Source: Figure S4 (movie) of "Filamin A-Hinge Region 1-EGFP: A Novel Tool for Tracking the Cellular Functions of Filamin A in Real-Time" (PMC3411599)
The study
The authors insert EGFP into the hinge 1 region of filamin A, an actin-crosslinking protein that binds the chemokine receptor CCR2B. They test whether the fusion works and use it to study filamin A and receptors in living cells.

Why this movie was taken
It follows receptor, filamin A and an endosome marker together in live HEK293 cells stimulated with the ligand CCL2 (20 nM in the related figure legend) at 37°C. Green is FLNa-EGFP (filamin A). Red is Cherry-Rab5 (early endosome marker). Blue is Flag-CCR2B, labelled at 4°C before stimulation with anti-Flag M1 and an Alexa 647 secondary antibody. Panels, left to right, appear to be green, red, blue and merge. Single confocal plane (Leica SP5), channels captured sequentially. The caption gives 30 min and "1 frame every 5 seconds"; with 93 frames these do not agree, so the real frame interval is uncertain. No clock or scale bar is visible in the supplied frames.

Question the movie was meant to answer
After CCL2 is added, where is CCR2B over time, and how does its position relate to Rab5 and filamin A?

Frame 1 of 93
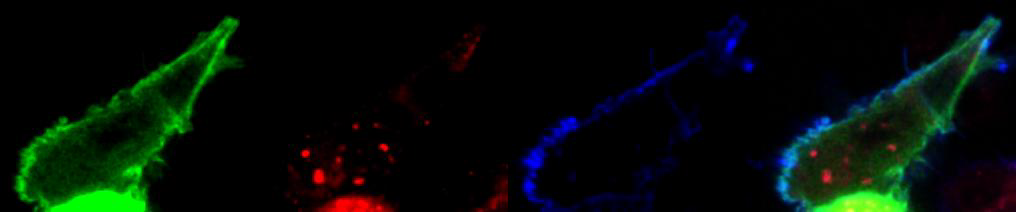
CCR2B, a seven-transmembrane chemokine receptor, is still almost entirely at the surface of this HEK293 cell, as expected because antibody applied in the cold reaches only exposed receptors and cold blocks endocytosis. The labelled receptor outlines the cell and is densest along the ruffled, blunt end and one flank, with patches at the narrow tip and on thin projections. That unevenness probably reflects folded membrane as well as receptor clustering, which the bivalent antibodies could increase.

Filamin A crosslinks actin filaments and, in other work, binds CCR2B's cytoplasmic tail (PMC2923182), so it could link receptor to cortex. Here FLNa-EGFP concentrates in the cortex and ruffles, overlapping receptor along much of the edge at this resolution, with a dimmer cytoplasmic pool; the darkest interior zone is probably the nucleus. Rab5, the GTPase that governs early endosome fusion, marks discrete puncta inside the cell body. The brightest of these carry at most a trace of CCR2B signal, too weak to tell from crosstalk, and this trace is the baseline that later loading must exceed.

CCL2 normally activates CCR2B, leading to phosphorylation, arrestin binding and internalization. The experiment asks whether this surface cohort moves into Rab5 endosomes, and whether filamin A stays at the cortex or accompanies it. The bright adjoining cell cannot be judged, but a third cell at the edge of the field shows Rab5 and a receptor outline with no detectable FLNa-EGFP.

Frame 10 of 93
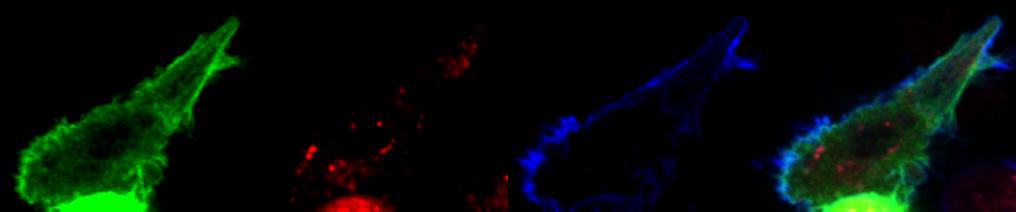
The labelled CCR2B is still at the plasma membrane, so any internalization has not yet produced a visible endosomal pool. The receptor keeps its dense patches at the blunt end and now traces the tip and neighbour-facing flank more continuously, while the Rab5 endosomes carry no more than the starting trace of receptor signal. Single clathrin-coated vesicles would be too small and dim to exclude.

The clearest change is in the neck, where the interior was nearly empty between two cortical lines. Filamin A there almost doubles into a fine meshwork, and a faint receptor haze appears with it, so the plane now grazes the cell's upper or lower surface. The neck may be flattening, or focus may be shifting; either way, this haze is surface receptor rather than uptake.

The compact filamin A patch at the neck gradually loosens into finer strands, rounded bulges on the opposite flank give way to shorter, spikier protrusions, and a curved filamin A-rich fold appears late beside the bright neighbour. This probably reflects ruffling and actin rearrangement, but without an unstimulated control it cannot be assigned to CCL2; warming or spontaneous motility could do the same. The largest Rab5 endosome gives way to smaller, scattered puncta, through movement, fission or focus.

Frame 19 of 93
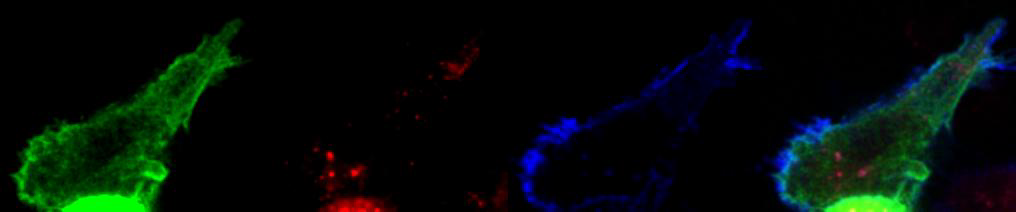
CCR2B remains at the plasma membrane, and endosomal loading is undecided. Very faint receptor spots appear inside the cell body, and one Rab5 endosome toward the bright neighbour carries slightly more receptor signal than endosomes of its brightness did at the start. The other large Rab5 puncta show no rise, so this could be early uptake or chance overlap near background. At the surface, receptor gathers into coarser clumps at the blunt end, perhaps through ligand- or antibody-driven clustering or membrane folding, and the receptor haze over the neck strengthens as more of its surface lies in the plane.

Rab5 endosomes, scattered earlier, end as fewer prominent puncta in the blunt half of the cell, probably through transport and possibly fusion, although movement out of the focal plane could also remove some.

Filamin A reorganizes fastest beside the bright neighbour. Its fan of strands curls into a loop, which then tightens into a compact, dense-rimmed protrusion, consistent with actin crosslinking in a folding ruffle. Such folds can close into macropinosomes, but no vesicle is seen detaching, and receptor is not comparably enriched there. Filamin A does not visibly accumulate on the Rab5 puncta.

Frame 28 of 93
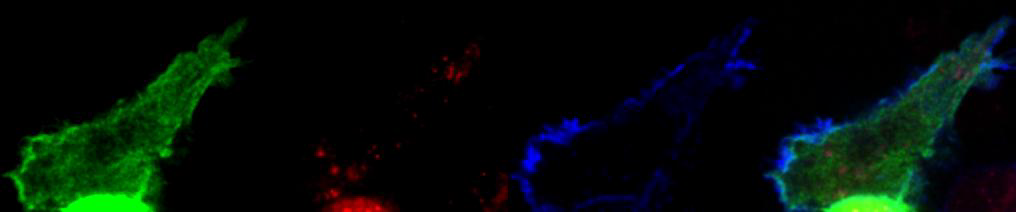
The filamin A-rich ruffle beside the bright neighbour is folding back into the cell. Its dense-rimmed loop first fills in, then breaks up and fades, leaving a straight filamin A strand along that edge. This fits actin disassembly or retraction, with filamin A released or redistributed as the crosslinked network comes apart. No vesicle is seen leaving it, so the macropinosome idea gains no support. Just toward the tip, a small protrusion rounds into a filamin A-rich knob, perhaps a retracting ruffle remnant. The blunt end also changes from a rounded margin to a pointed corner. The darker interior zone becomes less distinct, which a focal shift could explain.

Labelled CCR2B remains mainly at the plasma membrane, still clumped at the blunt end. The faint internal spots do not build up, so the earlier hint of endosomal loading remains unconfirmed. The bright Rab5 endosomes become smaller, dimmer puncta, while those near the tip resolve into a looser cluster, through movement, fission or focus.

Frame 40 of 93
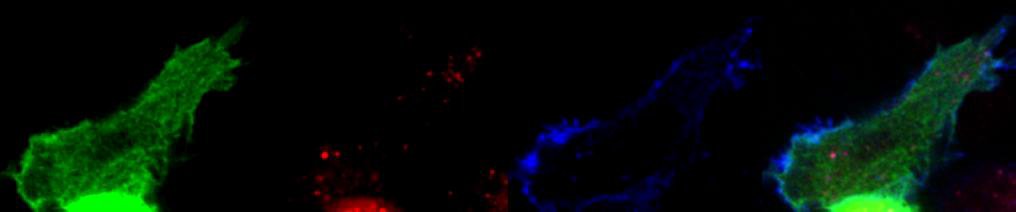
Labelled CCR2B is gathering into discrete spots, and the first endosome now carries clearly more of it than the starting trace. The brightest Rab5 endosome in the blunt half, prominent by the end, gains a receptor spot that sits on it in successive late frames at more than twice the signal seen on equally bright endosomes at the start. Crosstalk alone would not produce that rise, so receptor delivery is likely, though this is one endosome and nearly all receptor remains at the surface. Along the long outer flank, the nearly continuous receptor outline becomes beaded, while the blunt-end patches condense into rounder clumps. Receptor clustering in coated pits could produce this, as could antibody crosslinking or membrane folding.

Filamin A's knob on the neighbour-facing edge shrinks away first. The straight strand then frays into short spikes and fades into a finer meshwork, leaving thin threads that also carry receptor. These are probably retraction fibres left as the edge withdraws, although new filopodia are possible. Filamin A still shows no distinct enrichment on the Rab5 endosomes, so it appears to remain mainly with the actin network.

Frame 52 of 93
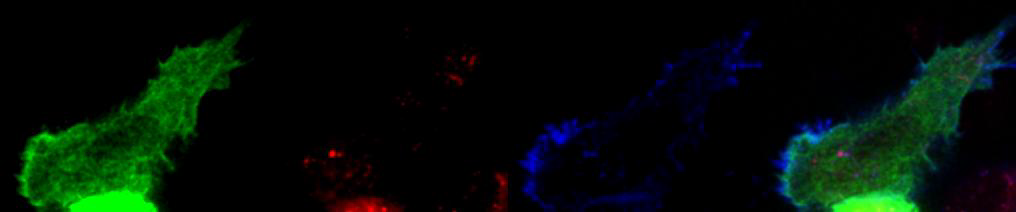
The blunt end is pulling in and rounding up, and its filamin A cortex thickens as it does. The side projection shortens first, then filamin A builds into a dense patch at the upper corner and finally a more continuous rim, as expected if crosslinked actin is compacting in a retracting edge. Just inside that corner, a round filamin A-poor zone becomes outlined. It could be a vacuole, a macropinosome or a gap under a fold, and it shows no obvious receptor lining.

CCR2B does not simply follow this cortex. Its spiky clumps extend beyond the filamin A-rich edge, probably on thin membrane projections or retraction fibres with little filamin A.

Along the neck, the receptor outline becomes fainter and more broken, while small spots are scattered across the cell toward the tip. Internalization would explain this, but so would bleaching or spots on the upper or lower membrane. The prominent Rab5 endosome keeps its receptor spot throughout the interval as it shifts, which makes shared cargo much more likely than chance overlap. A few fainter receptor spots appear on other Rab5 puncta, but most endosomes are still little loaded. Filamin A does not mark the receptor-positive endosome.

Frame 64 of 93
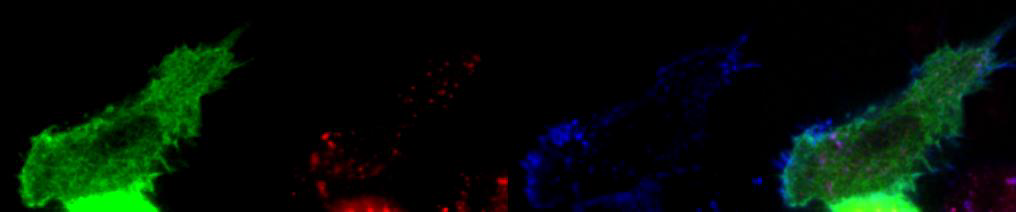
CCR2B is now convincingly associated with many early endosomes. On the bright endosome that already carried receptor, receptor signal more than doubles within about three frames early in the interval while Rab5 stays near its display ceiling, as delivery or fusion of receptor-bearing vesicles would produce. The pair stays matched while drifting toward the outer flank, and further receptor spots in the blunt half coincide with Rab5 puncta. Substantial receptor remains in rounded clumps near the surface, so uptake is partial, and CCL2 dependence needs an unstimulated control.

Rab5 puncta become more numerous through the neck and toward the tip. By the end about half of the receptor spots there match Rab5, far above chance, so loading is not confined to the blunt half. More Rab5 may be recruited, or endosomes may be dispersing, but the sharper nuclear shadow suggests a focal shift also brings more into view. The third cell, with Rab5 but no detectable FLNa-EGFP, gains receptor-positive Rab5 endosomes over the same interval. A shared trigger is likely, and filamin fusion expression is evidently not required.

Filamin A spikes on the outer flank shorten into small knobs, probably retracting protrusions, while those facing the neighbour bend and re-form. Filamin A forms no clear coat on receptor-positive endosomes, suggesting that CCR2B largely leaves the filamin-rich cortex behind on entry.

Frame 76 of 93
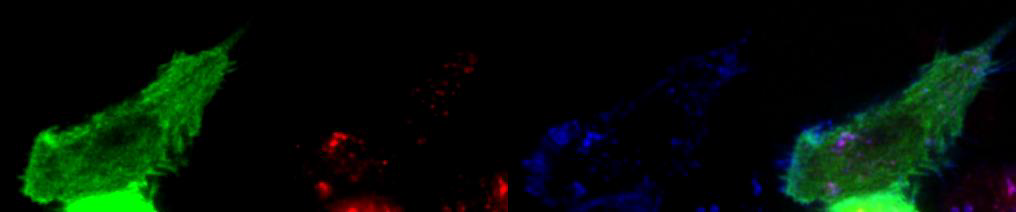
CCR2B-loaded early endosomes are now remodelling as a group. Inside the outer flank of the blunt half, several small receptor spots give way to one compact bright spot, which is then replaced by paired, elongated and branching shapes. Rab5 puncta show much the same rearrangement and overlap the receptor throughout, strengthening the case for shared compartments. Clustering, homotypic fusion (which Rab5 promotes) and later tubulation or fission could explain this, but tethered neighbours shifting in and out of the plane would look similar. A second receptor- and Rab5-positive structure becomes prominent deeper in the blunt end, so loading is not confined to one site.

The clumps at the blunt margin soften but persist, so uptake remains incomplete. Small receptor spots become more evident in the neck and toward the tip, and well over half now match Rab5, so the narrow end is loading in parallel, into smaller and dimmer endosomes. One such endosome becomes recognizable at the base of the neck.

Filamin A instead resolves into roughly parallel strands in the neck and spikes along the neighbour-facing edge, while the tip narrows. This probably reflects actin bundling or retraction. Filamin A still does not outline the loaded endosomes.

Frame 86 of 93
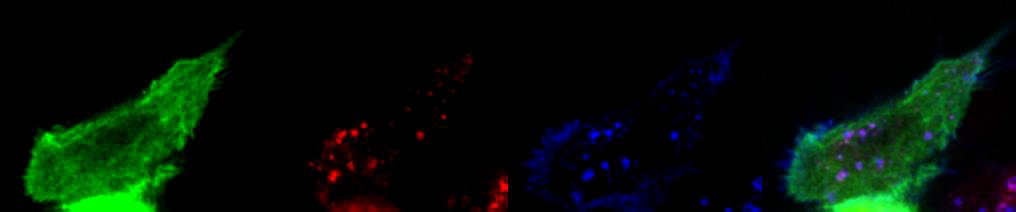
CCR2B now occupies a well-populated set of early endosomes. The elongated, clustered structures inside the outer flank resolve into a row of separate round spots, while others brighten deeper in the blunt half. The endosome at the base of the neck, faint before, brightens strongly in both receptor and Rab5. Nearly every bright receptor spot has a Rab5 partner, and the pairs keep matching as the pattern rearranges. This fits continued delivery and fusion concentrating receptor in discrete compartments, although separation of a cluster and endosomes moving into the plane probably contribute. The round endpoint gives no sign of lasting tubules, so recycling or sorting cannot be inferred.

Receptor remains at the blunt margin as fainter, diffuse clumps, so surface clearance is incomplete; bleaching could share in that fading.

Filamin A spikes facing the neighbour shorten and merge into a smoother edge, probably through retraction and actin remodelling. A filamin A focus in the neck lies about three endosome widths from the neck-base endosome and carries no receptor, while the endosome itself is, if anything, slightly poor in filamin A. The loaded endosomes as a group show no filamin A enrichment over the surrounding cytoplasm.

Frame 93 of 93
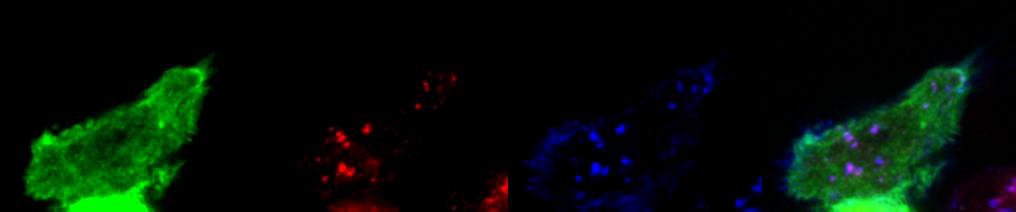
CCR2B ends the movie with its brightest signal in early endosomes, but they hold only roughly a third of the labelled receptor in this plane; the rest lies at the blunt margin, along contact with the neighbour or as diffuse signal, so surface clearance is incomplete. In the blunt half, the row of separate receptor spots becomes irregular, and the deeper spots gather into a larger bright cluster that Rab5 matches. Clustering or homotypic fusion could produce this, but two touching endosomes would look the same. The Rab5-paired spots in the narrow end grow brighter and crowd together as that end shortens. The endosome at the neck base dims in both markers, probably by leaving the focal plane.

The tip is retracting, fastest over the last three frames, when its filamin A-rich front pulls back by about 5% of the cell's length. Filamin A first holds its pointed outline, then gathers into a dense curved rim as the tip blunts, leaving a faint projection beyond. Actomyosin contraction with crosslinked cortex compacting behind it is a likely cause. A filamin A focus in the neck sharpens too, without receptor or Rab5. Receptor and Rab5 therefore converge while filamin A stays mainly cortical, but CCL2 dependence remains untested here.

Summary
CCR2B starts at the surface of this HEK293 cell, where cold labelling marked only exposed receptor, while Rab5 endosomes inside carry at most a trace of receptor signal (frame 1). Activated chemokine receptors are normally internalized into vesicles that fuse with Rab5 endosomes. Up to about frame 35 that trace does not clearly rise. One bright Rab5 endosome gains a receptor spot by frame 40 (about 3 min at 5 s per frame, or 13 min if the movie spans 30 min) and keeps it as it moves. Loading rises sharply around frames 53–55 (4.5 or 17 min) and spreads to both ends of the cell by frame 64 (5 or 20 min). Pairs cluster by frame 76 (6 or 24 min) and are the brightest receptor structures at frame 93 (8 or 30 min), when they hold roughly a third of the in-plane label.

Filamin A, which crosslinks cortical actin, behaves differently. Ruffles fold and dissolve, spikes shorten, strands appear in the neck, and the tip retracts late. It is not enriched on loaded endosomes. Warming, spontaneous motility or CCL2 could drive this remodelling.

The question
CCR2B moves from the plasma membrane into Rab5-positive early endosomes, as frames 1, 40–55, 64, 76 and 93 show. Pairs that keep matching as they move, at rates far above chance, make accidental overlap unlikely. Receptor and filamin A overlap at the cortex initially, then largely separate: average filamin A signal on receptor-positive endosomes is no higher than in the cytoplasm around them. Earlier work in fixed THP-1 and A7 cells saw filamin A with CCR2B in vesicles, and found that lack of filamin A delays uptake (PMC2923182), so weak or brief association masked by the cytoplasmic pool remains possible.

The movie answers the location question clearly in sequence but only partly overall. The frame interval is uncertain, and one plane cannot give the true internalized fraction. Without an unstimulated control, uptake cannot be assigned to CCL2, and bivalent antibodies might promote it. Filamin A's requirement is not tested.

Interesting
First, receptor clumps at the blunt end extend beyond the filamin A-rich edge through most of the movie, while along the neck the two edges coincide, which argues against simple channel misalignment. CCR2B may occupy thin projections with little filamin A, so surface coupling may be local. Confidence is moderate, since dim filamin A could mislead. Membrane dye, super-resolution imaging and a filamin-binding-deficient receptor would test it.

Second, a third cell with Rab5 but no detectable FLNa-EGFP loads receptor into Rab5 endosomes at about the same time (frames 55–64). A common trigger such as ligand, warming or antibody probably acts on both, and expression of the filamin fusion is not needed; endogenous filamin A may still contribute. Confidence is moderate, because only part of one such cell is visible. Filamin A knockdown with and without CCL2, using Fab labelling, would help.

Third, the tip retracts late and filamin A compacts into a curved rim (frames 86–93). Contractile actomyosin might gather crosslinked cortex. The retraction is clear, its cause speculative. Myosin II imaging, ROCK inhibition and vehicle controls would test it.

